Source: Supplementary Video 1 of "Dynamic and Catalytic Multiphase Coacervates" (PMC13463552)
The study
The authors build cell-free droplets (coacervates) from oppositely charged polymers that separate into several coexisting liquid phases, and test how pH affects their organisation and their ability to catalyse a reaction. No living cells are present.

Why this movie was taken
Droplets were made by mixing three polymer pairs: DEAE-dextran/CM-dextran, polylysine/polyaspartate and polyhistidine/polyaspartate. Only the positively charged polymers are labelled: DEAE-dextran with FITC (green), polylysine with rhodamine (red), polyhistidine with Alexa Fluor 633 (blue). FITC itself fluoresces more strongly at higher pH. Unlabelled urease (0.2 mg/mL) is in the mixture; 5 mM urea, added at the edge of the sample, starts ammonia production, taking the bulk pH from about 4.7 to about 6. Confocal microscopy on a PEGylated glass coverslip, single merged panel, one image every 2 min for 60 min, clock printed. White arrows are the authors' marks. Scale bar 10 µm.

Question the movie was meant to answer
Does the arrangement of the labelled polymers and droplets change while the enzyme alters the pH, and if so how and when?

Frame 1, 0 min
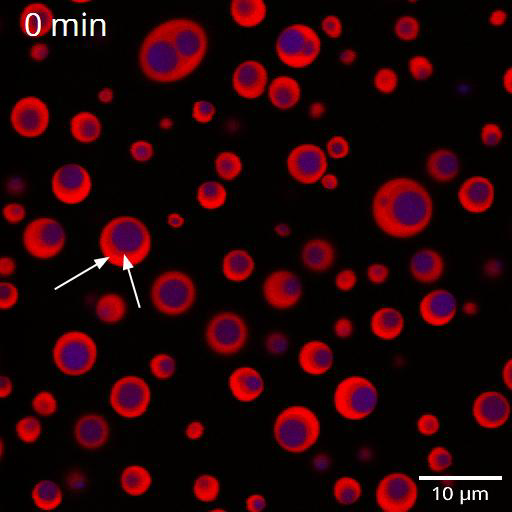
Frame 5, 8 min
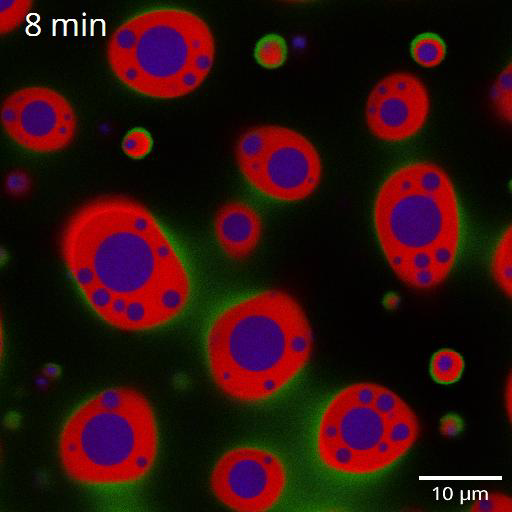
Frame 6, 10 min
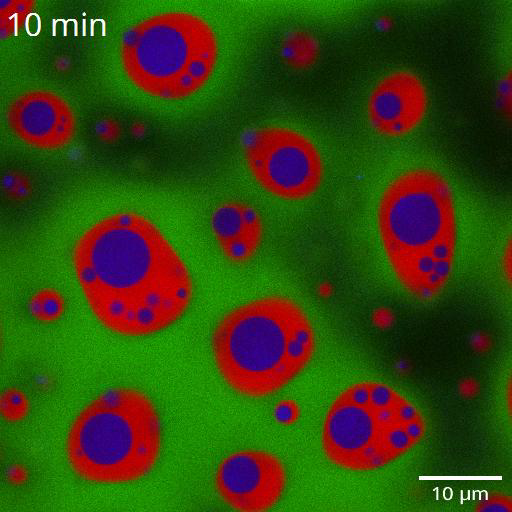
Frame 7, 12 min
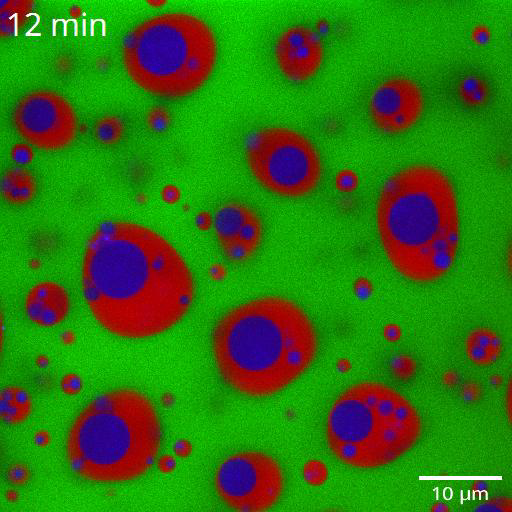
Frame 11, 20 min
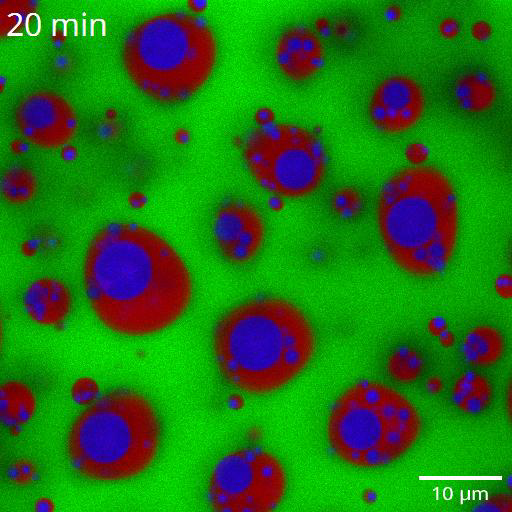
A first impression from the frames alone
Polyhistidine cores shift to the same side of many separate droplets as the dextran phase arrives. Seen: at 8 min most main cores sit near the middle of their polylysine droplets. By 10-12 min most have moved toward the left or upper-left rim, and they stay there to 60 min; the upper-central droplet is an exception. The hosts barely move. The shift coincides with the spread of dextran-rich liquid, which at 10 min still leaves gaps mainly in the upper and right parts of the field. The notes record off-centre cores but not their shared direction. Inference: separate droplets polarising together suggests a field-wide cue, such as a urea, ammonia or pH gradient causing interfacial (Marangoni) motion, shear from the advancing dextran liquid, or one-sided loss of the outer polylysine layer. A constant colour misregistration is unlikely because the cores were centred at 8 min.

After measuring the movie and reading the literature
Droplet cores turn off-centre the same way
In one recording, ten of ten measured layered droplets became lopsided in roughly the same direction within four minutes as a dextran-rich liquid appeared around them, partly because the inner cores moved and more because the outer shells drew back on one side; the cause is untested.

Cause could not be tested: the movie has no z-stack or flow tracer, and the side of urea addition was not found. The alignment was also absent from the other urease movie. What follows is therefore one field with ten tracked droplets.

Polyhistidine cores sit inside polylysine hosts while urease raises the pH. The first reader noticed many cores shifting to the same side as dextran-rich liquid appeared. The pixels agree. From 8 to 12 min, ten of ten large droplets show the core moving left or upper left relative to its host. The main step is 8-10 min (R 0.87), when the median offset rises from 2.8 to 9.5 px. A slight shared offset of about 1 px is already present at 8 min. Colour registration is good to 0.6 px on average, and a relative measure cannot come from uniform drift. By 60 min, seven of nine droplets with a printed value still point left.

Part of the reader's description needs changing. Hosts do change: left edges retreat about 9 px (1.1 µm), top edges 5, right edges none. Host centroids move right 4.4 px and cores left 3.5 px on average, seven of ten cores leftward. So more than half of the horizontal shift is host reshaping. The 'exceptional' upper-central droplet also moved left; its core had started on the other side.

A shared direction suggests a shared cue, and urea was added at the sample edge. Host red signal was skewed right or lower right in nine of ten droplets at 8 min, before most of the shift. But the dextran gradient at 10 min runs toward the lower left, not along the shift, and local dextran asymmetry predicts shifts weakly at 8 min and not at 10 min. A focal change through leaning droplets is the main rival, because upper-left borders are blurred at 6-8 min. The transmitted-light panels of this field look similarly lopsided by eye, which argues against pure optics but was not measured.

In the other urease movie cores also go off-centre, in unrelated directions, and the pH-lowering movie has no coherent steps. Off-centring may be an ordinary wetting response; the alignment is specific to this field.

The paper shows the frames (Fig. 4, Supplementary Fig. 22) without describing a shared direction in what was read. Protein droplets are known to develop flows and swim in ammonia gradients (PMC11082165). Alignment of nested cores would be a new case of that kind if a gradient is responsible. A z-stack series with urea added from opposite sides would decide.

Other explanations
1. Imaging geometry, about 30%: a focal change through leaning hosts or a tilted sample. For: upper-left borders look blurred at 6-8 min, which could also produce the red skew; new small droplets enter the plane; no z-stack. Against: core area changes only 2-14%, and the transmitted-light panels of the same field look similarly lopsided by eye, not measured.
2. Ordinary wetting change as pH rises, with side set by droplet history and agreement by chance, about 15%. For: cores also go off-centre in si_005 in unrelated directions; the paper reports polyhistidine at the interface at pH 8.5. Against: R 0.87 over 10 droplets, though droplets in one field are not fully independent. Wetting may let cores leave the centre without choosing the side.
3. Colour misregistration or uniform drift, under 3%: the red-channel check and the relative measure exclude them.
4. Steric push by small polyhistidine droplets gathering lower right in several hosts: not measured, and would still need a common cue.

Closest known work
Nearest, opened by passages: PMC11082165. Urease-loaded protein droplets swim toward each other, passive ones respond to ammonia and pH gradients by Marangoni flow, and pinned droplets show oriented internal flow. Same: urease, ammonia, shared direction. Different: single-phase droplets with measured gradients. Left as new: alignment of cores inside nested three-phase droplets with one-sided host retreat, in one field, without a measured gradient.
Also opened by passages: PMC11223496, simulated condensates moving in reaction-driven gradients; PMC12716314, pH and fatty acid change multiphase wetting, no shared direction found; PMC8179374, keyword search only, no match.
Abstract only: PMC12232295, an interfacial protein alters multiphase wetting.

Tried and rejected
Rejected after testing: colour misregistration, threshold choice, uniform drift. Tested and at best weak: cores following local dextran asymmetry. Tested and not supported: loss of the bright outer layer from its thick side, since the shift points away from the brighter red side (mean cosine -0.78 at 8 min, -0.53 at 6 min), though border blur may bias this and the size of the red skew was not resolved in the printout. Alignment in other movies: absent. Not possible: z-position, urea side, flow. A check failed on saving; a check returned nothing and was rerun as a check.

